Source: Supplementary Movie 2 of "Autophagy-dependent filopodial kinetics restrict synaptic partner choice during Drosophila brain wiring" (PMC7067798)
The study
The authors image photoreceptor axon terminals live in intact, cultured Drosophila pupal brains and ask what autophagy, a degradation pathway, does during synapse formation. R7 axon terminals lie in the medulla and extend thin filopodia; a few of these have bulbous tips, which the authors call synaptogenic filopodia.

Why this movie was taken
To follow an early marker of autophagosome formation in a living terminal. It appears to match the paper's R7 recording at about 60% of pupal development, with no autophagy gene mutated. Left panel: CD4-tdTomato (magenta) marks the axon membrane and GFP-Atg5 (green; labelled Atg5-GFP) is the early autophagosome marker. Right panel: the GFP-Atg5 channel alone, in grey. Two-photon imaging. An arrow in each panel marks a site chosen by the authors. The printed clock runs from 0:00 to 20:00, read here as minutes:seconds. Scale bar 2 µm. The film opens with a title card.

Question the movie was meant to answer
Where and when does the GFP-Atg5 signal appear in the terminal, and how does the shape of the terminal and its filopodia behave over the same period?

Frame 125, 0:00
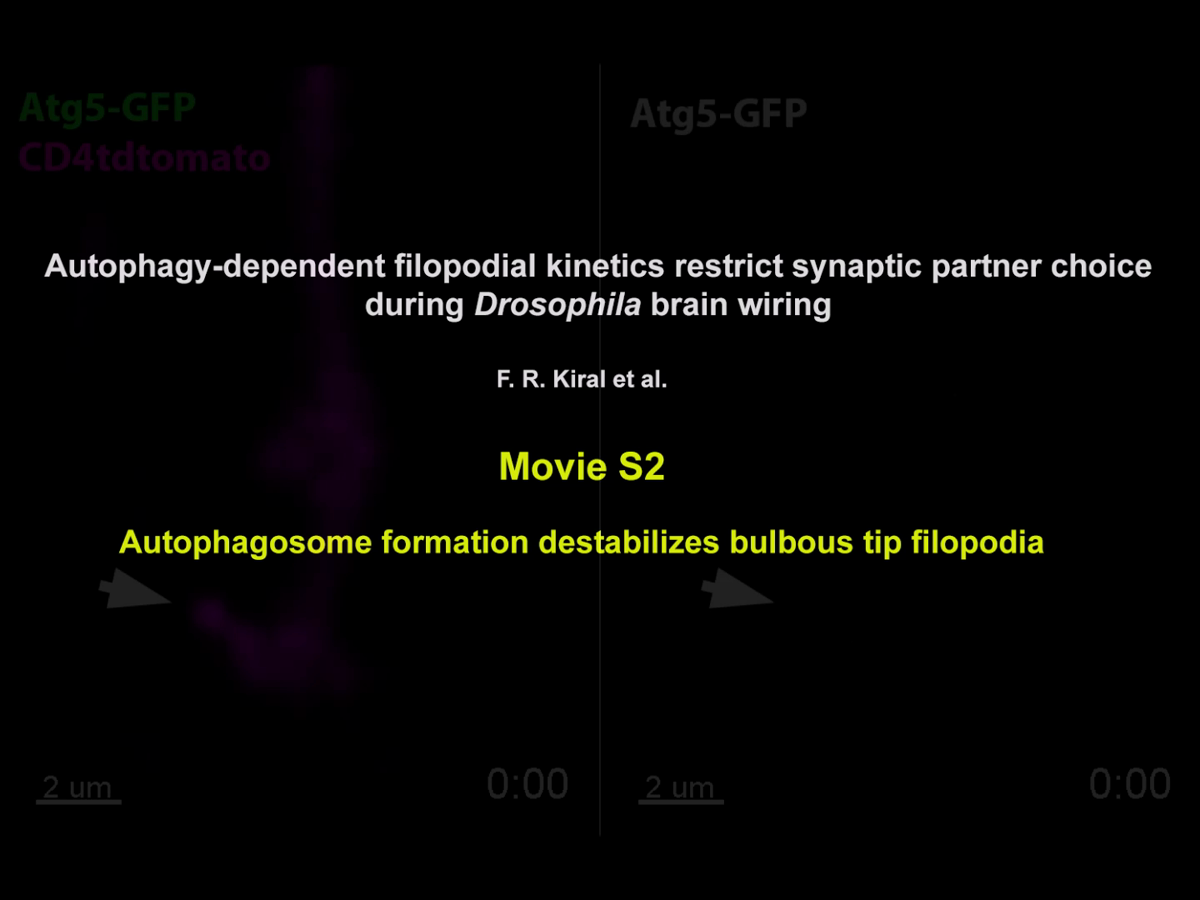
An R7 photoreceptor axon runs down into the medulla of the pupal brain and is in the phase when its terminal is choosing synaptic partners. CD4-tdTomato outlines its membrane: a thin shaft, a swelling along its length, and an expanded ending. From such terminals, actin-driven filopodia extend and retract over minutes, sampling neighbouring neurites. Most are transient. From other work on R7, the few that acquire a bulbous tip last longer and accumulate early synaptic assembly proteins, so their lifetime probably limits which contacts can become synapses.

GFP-Atg5 reports a different process. Atg5 works in the complex that attaches Atg8 to lipid on the growing isolation membrane, and largely leaves once the autophagosome closes, so a punctum should mark formation rather than a mature, travelling autophagosome. The experiment asks whether such puncta arise in a filopodial tip, and whether the filopodium then persists or collapses. The title card gives the authors' answer, which the recording still has to show.

At 0:00 the terminal already bears a short side process ending in a rounded swelling beside the arrow, consistent with a bulbous-tip filopodium. No Atg5 punctum is evident, but the image is dimmed beneath the title, so its absence cannot yet be judged.

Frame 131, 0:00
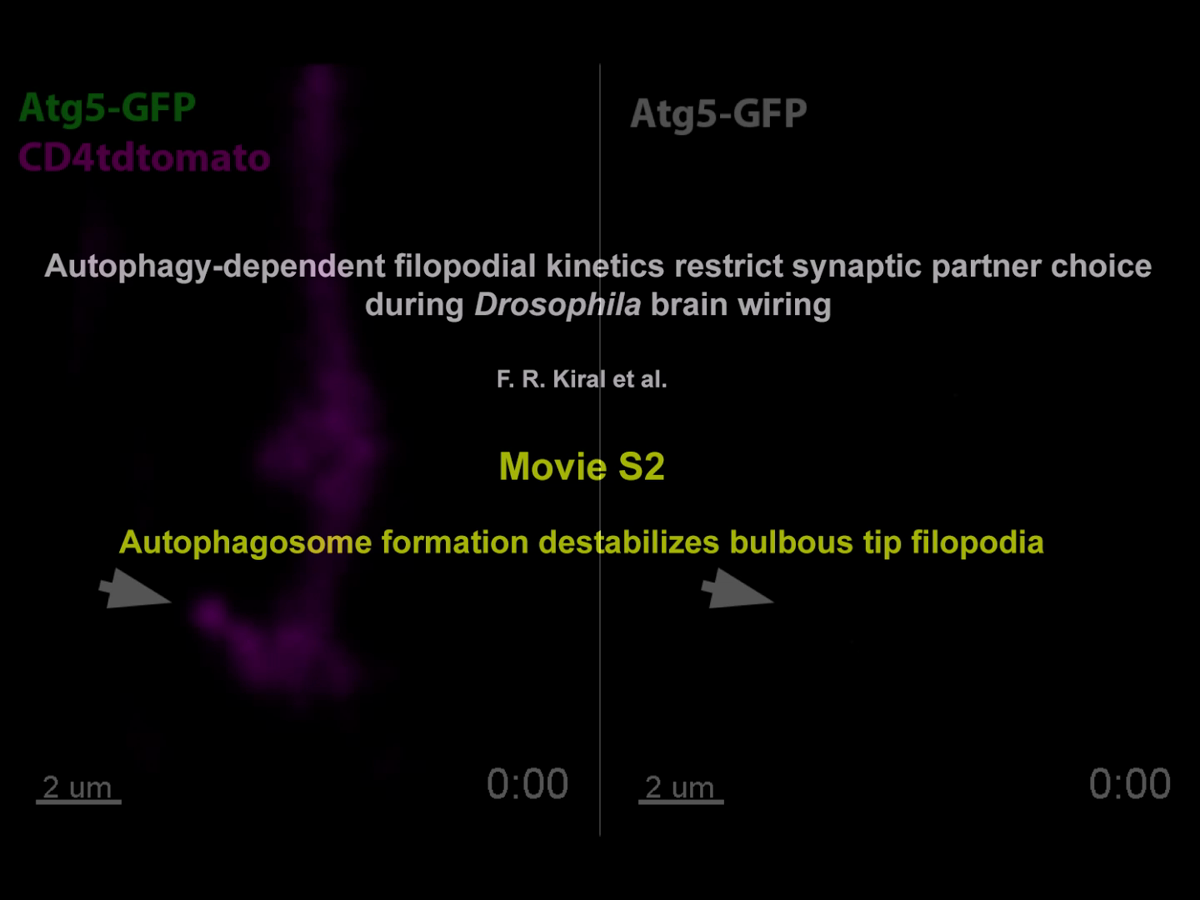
The R7 terminal has not changed, because the clock still reads 0:00 and the overall brightening is the title fading out, not a rise in CD4-tdTomato.

The clearer view does strengthen the reading of a bulbous-tip filopodium. A process only one to two micrometres long leaves the terminal's expanded ending, narrows, then widens into a rounded tip at least as bright with membrane marker as the brightest part of the terminal. A tip wider than its neck suggests that membrane and cytoplasm have collected there, which probably gives room for synaptic cargo and, in principle, for an isolation membrane to assemble. A single time point cannot show whether this bulb is long-lived, or is simply a filopodium retracting or seen partly end-on.

No GFP-Atg5 punctum stands out in the tip or elsewhere in the terminal, although the image is still dimmed, so a weak one could be missed. Provisionally, the bulb is present before any detectable Atg5 recruitment.

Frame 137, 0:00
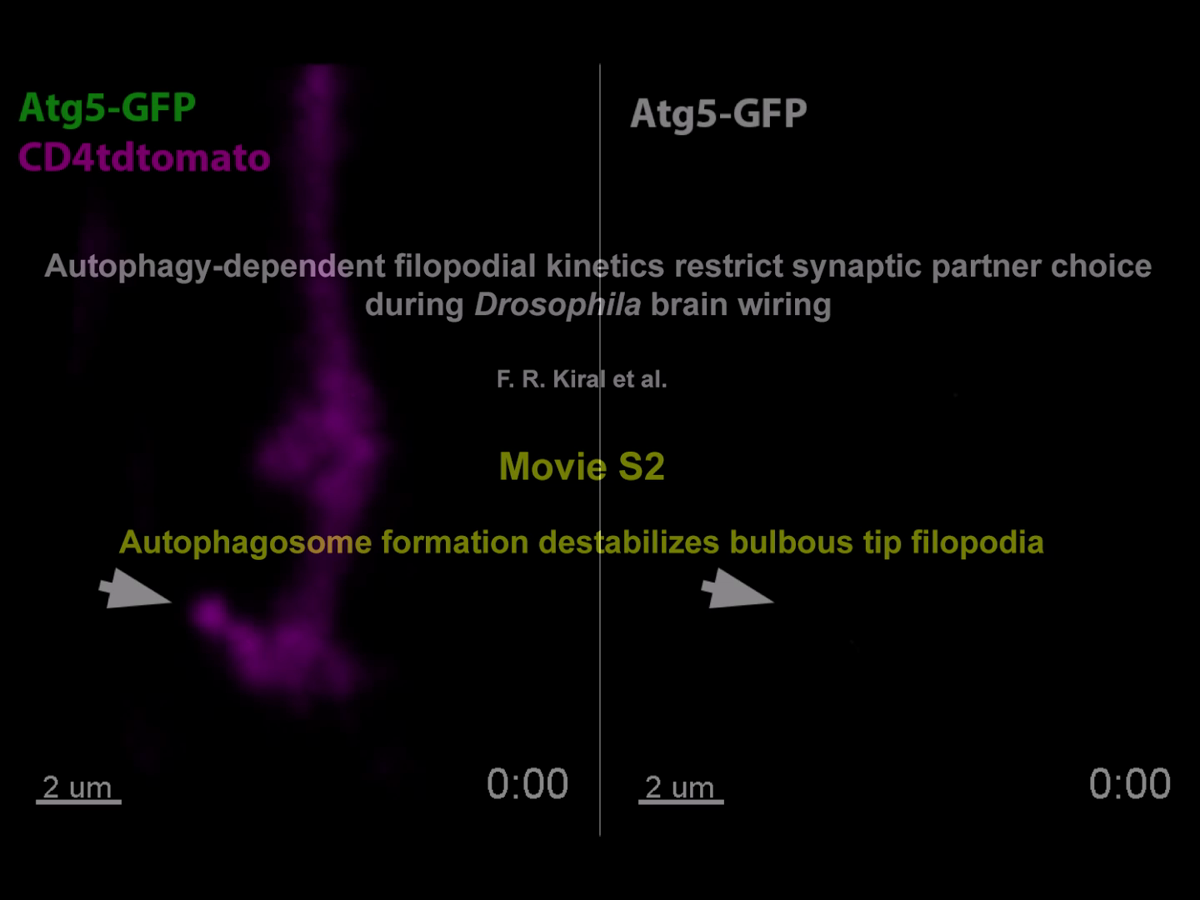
The R7 terminal is still at its starting moment: the clock has not advanced, and the shaft, the swelling, the expanded ending and the bulb-tipped filopodium keep the same shape and position while the title fades. No filopodial growth, retraction or Atg5 recruitment can be read from this interval.

The terminal's baseline is now easier to judge. CD4-tdTomato is at least as strong in the small bulb as in the much larger ending, so the tip is rich in membrane for its size, perhaps because its surface is tightly curved or because it holds internal vesicles. GFP-Atg5 still forms no visible punctum there, and no diffuse signal outlines the axon. Any Atg5 protein present is therefore probably spread through the cytoplasm below the display threshold rather than gathered on an isolation membrane, though the remaining dimming could still hide a faint punctum.

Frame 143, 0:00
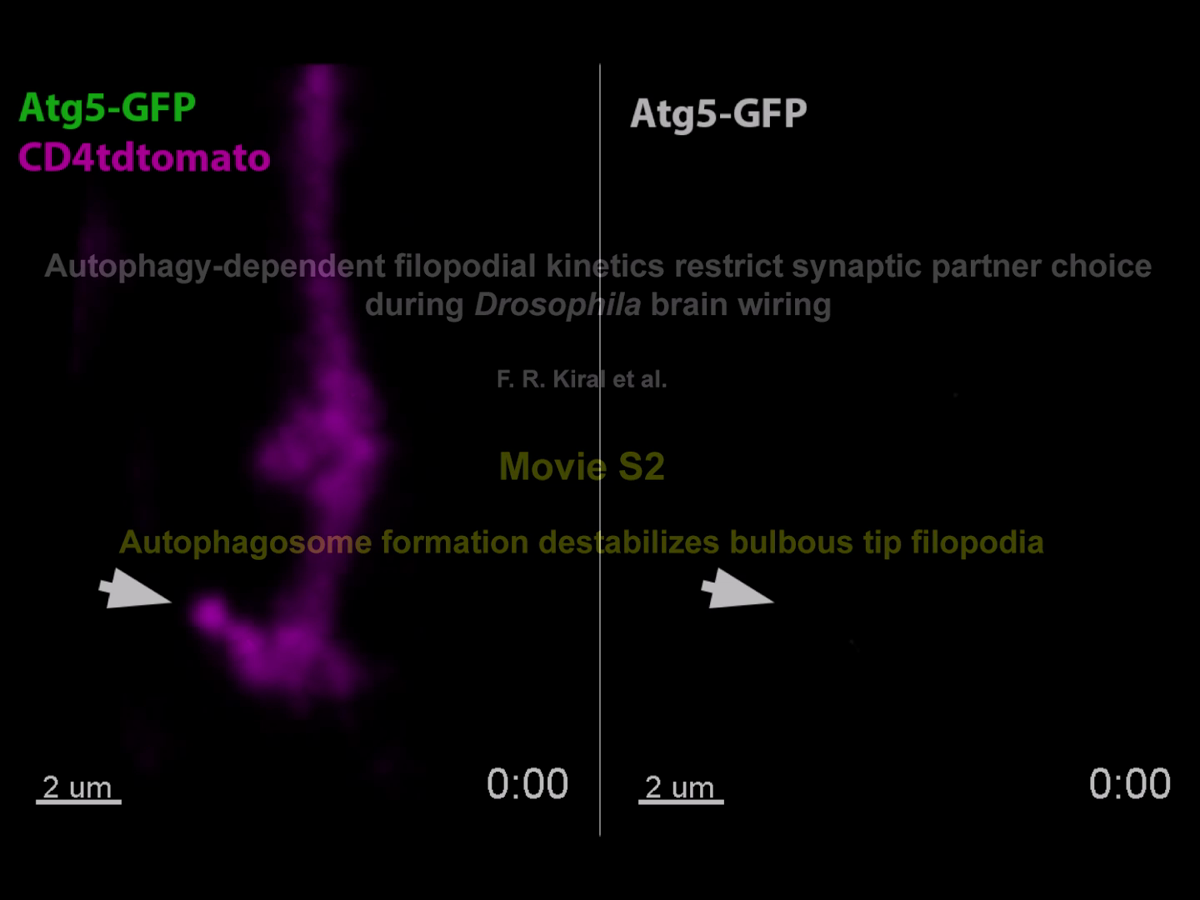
The R7 terminal is still at its starting moment, with the clock at 0:00 and its outline unchanged, so the further brightening is still the title fading and says nothing about filopodial dynamics or autophagy.

The clearer view adds one point about the baseline. The bulb-tipped filopodium is the only distinct side process on the terminal; elsewhere the expanded ending and the swelling have only blurred, lobed edges. That fits other R7 work, in which very few filopodia carry a bulb at any one time. It does not show that the terminal lacks ordinary filopodia, because these hold so little CD4-tdTomato membrane that they could fall below this display range.

GFP-Atg5 still forms no punctum in the bulb, even with much of the dimming gone, which strengthens the provisional reading that the bulb exists before detectable Atg5 recruitment.

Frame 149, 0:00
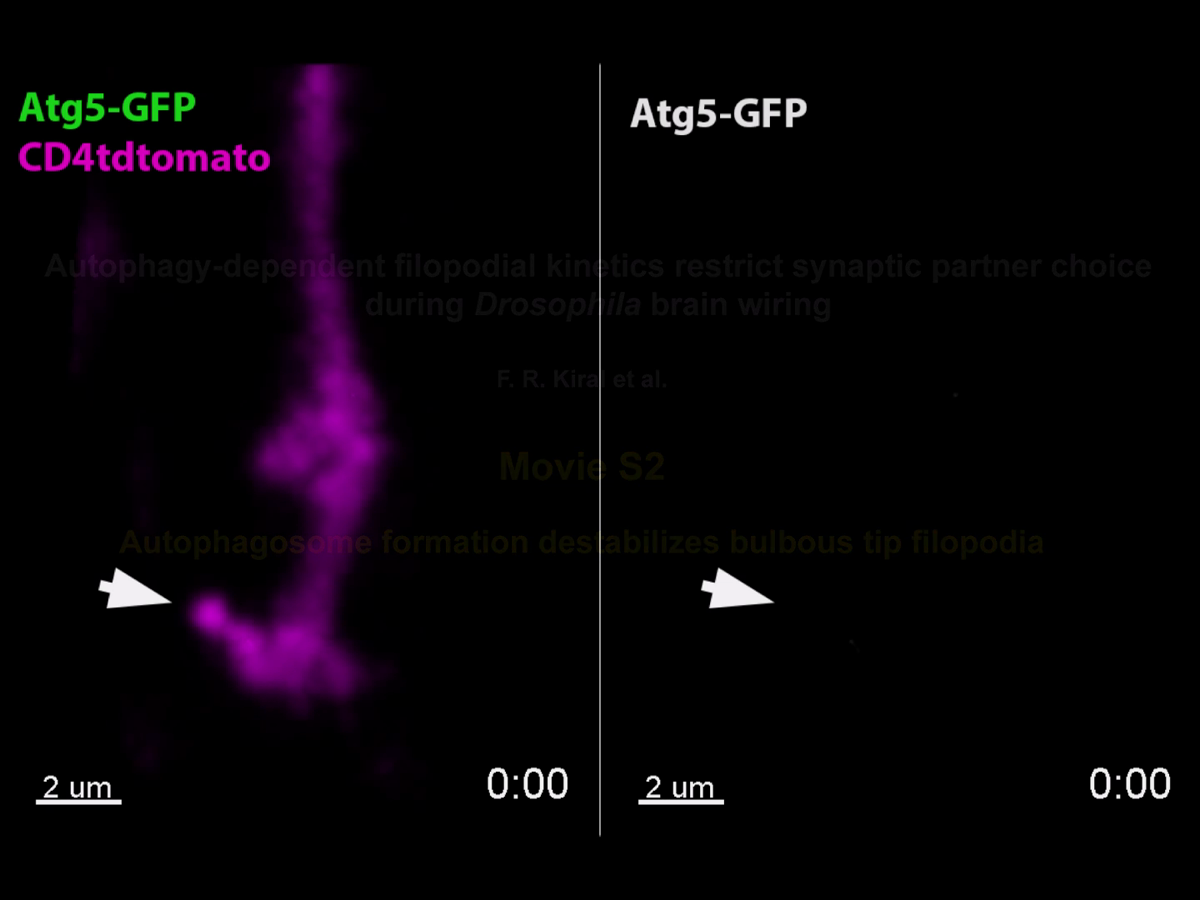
The R7 terminal is still held at 0:00 and has not moved, so this interval contains no filopodial or autophagic event; the title fade is nearly complete.

With the dimming almost gone, GFP-Atg5 still forms no punctum in the bulb, so the bulb very probably precedes detectable Atg5 recruitment. Two barely visible specks of GFP-Atg5 map onto the axon, one in the swelling and one near the base of the bulb-tipped filopodium. They are too small and weak to tell from detector noise, and only persistence or growth once the clock runs would suggest isolation membranes.

Faint CD4-tdTomato wisps below the expanded ending may be thin ordinary filopodia, which supports the earlier caution that these sit near the display limit.

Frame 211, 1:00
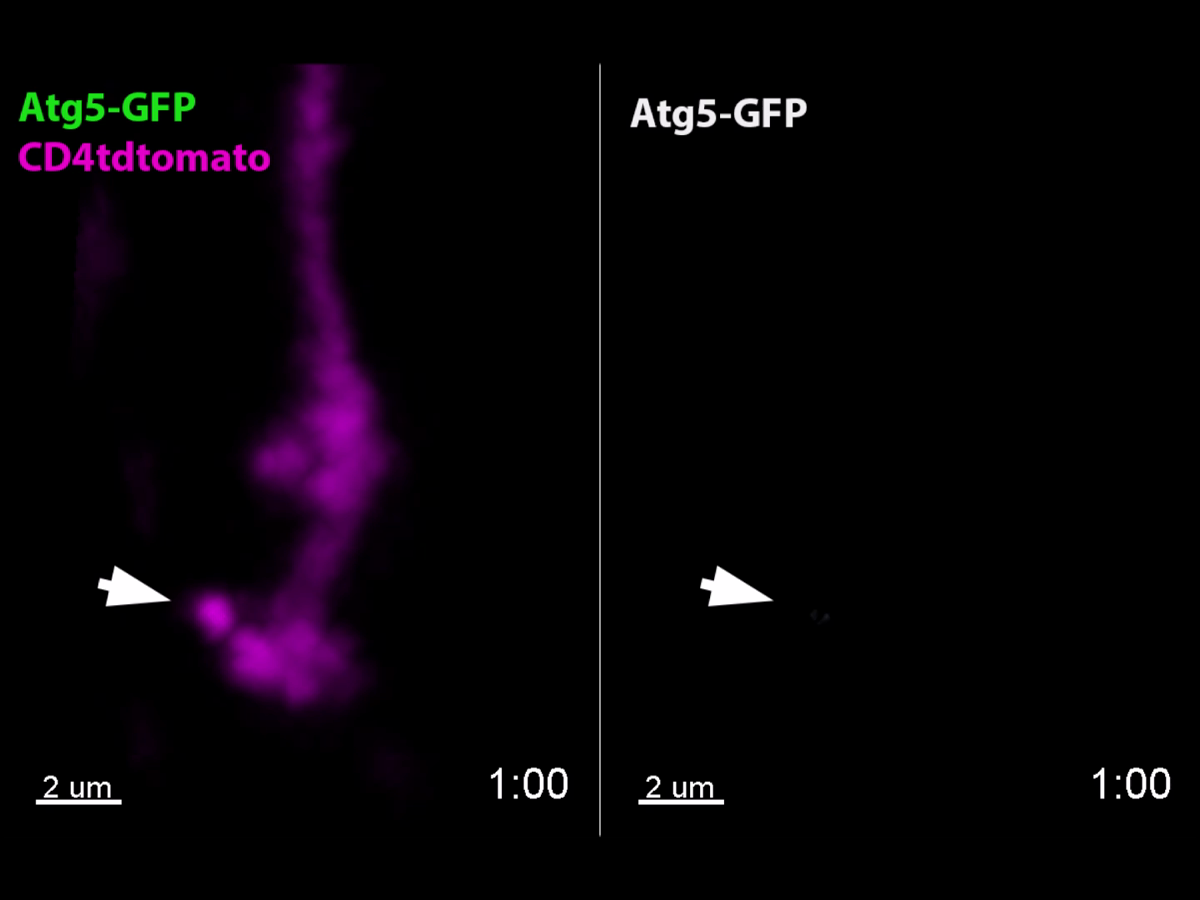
The bulb-tipped filopodium survives its first minute, and its tip now holds the first GFP-Atg5 signal that fits the expected site. A very faint cluster of specks maps onto the bulb itself, whereas the two specks noted at 0:00, in the swelling and near the filopodium's base, are gone, so they were either noise or very short-lived assemblies. If the new signal persists and grows, it would suggest Atg5 gathering on an isolation membrane inside the bulb; at this strength, in one time point, it remains only a candidate.

The bulb keeps its strong CD4-tdTomato and nearly its position, but its neck has become thinner and dimmer. Membrane may be shifting out of the neck into the bulb or the terminal, although a slight tilt out of focus would look similar. Meanwhile the swelling's side lobe stands out more and the terminal's ending has lost some of its fine edge, so the membrane is remodelling within a minute while the filopodium holds.

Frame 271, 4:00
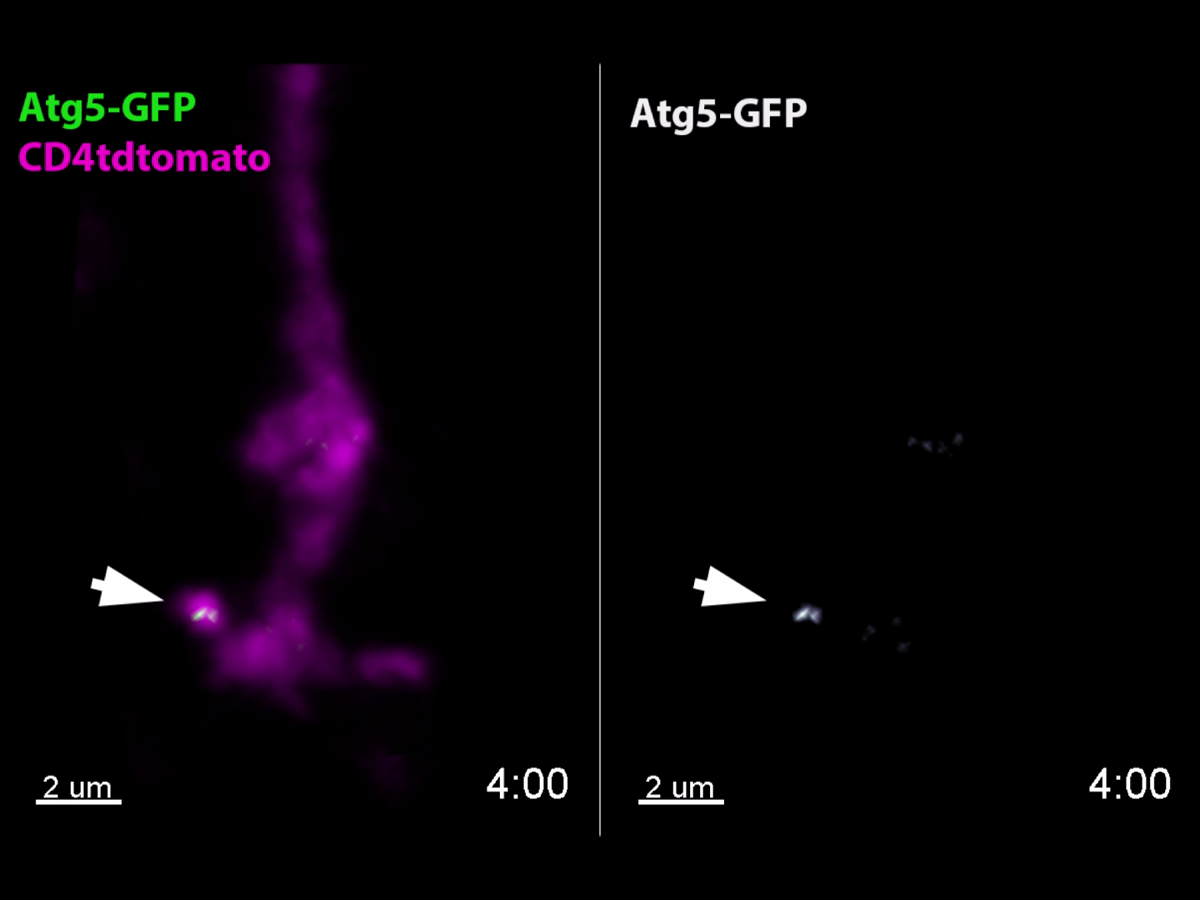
The R7 terminal is probably assembling an autophagosome inside the bulb. The 1:00 candidate holds up: GFP-Atg5 becomes a compact punctum in the tip by 2:00 and by 4:00 is more than three times stronger, though split into two spots. Progressive gathering over about three minutes fits Atg5 recruitment to a growing isolation membrane; in other neurons, autophagosomes form in the distal axon near synapses (PMC9548526). Spillover from CD4-tdTomato is unlikely, because the tip was already membrane-rich when it had almost no Atg5 signal.

Weak specks also appear in the swelling at 2:00 and 4:00, and in the ending by 4:00. They could be small Atg5 assemblies, but stay far weaker than the bulb's.

The bulb persists although its neck is barely visible, probably because it is too thin or out of focus. Opposite it, the ending forms a point by 2:00 and an elongated process by 4:00, only dimly joined to it, so protrusion continues elsewhere while Atg5 accumulates.

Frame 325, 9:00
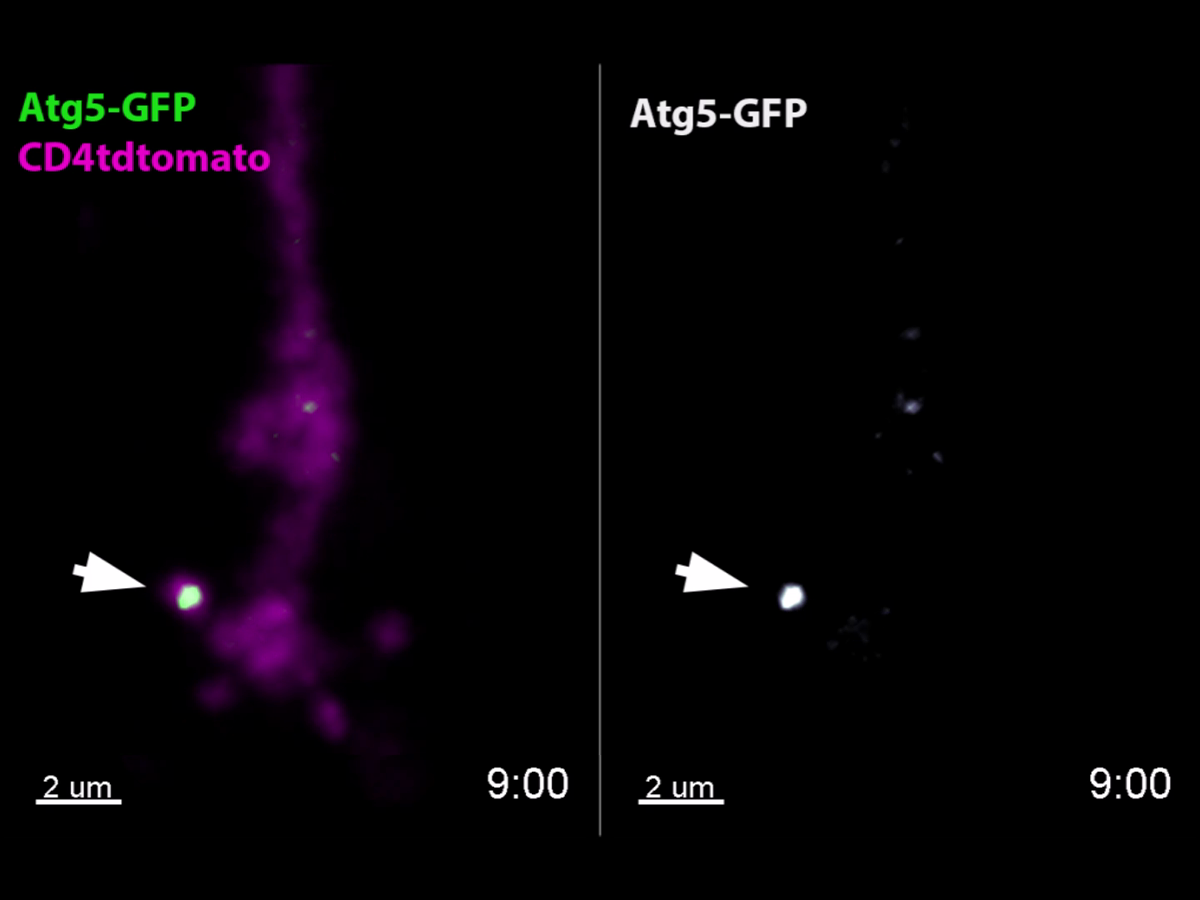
The bulb keeps concentrating Atg5 rather than releasing it, so its autophagosome is probably still forming. The split punctum of 4:00 is a single compact spot by 7:00, and by 9:00 it is much brighter and fills much of the bulb, about half a micrometre across, although saturation may exaggerate its size. Because Atg5 largely leaves as an autophagosome closes, continued gain suggests an isolation membrane still expanding; a GFP-Atg5 aggregate would be an alternative. The spot stays in the bulb, so there is no sign yet of transport toward the shaft.

The bulb has neither collapsed nor withdrawn, even with this load. Its neighbours turn over faster: the elongated process opposite is gone by 7:00, while short, knobbed processes emerge below the ending and one appears on the opposite side again by 9:00. Specks in the ending and swelling brighten briefly at changing places, so only the bulb sustains Atg5 recruitment.

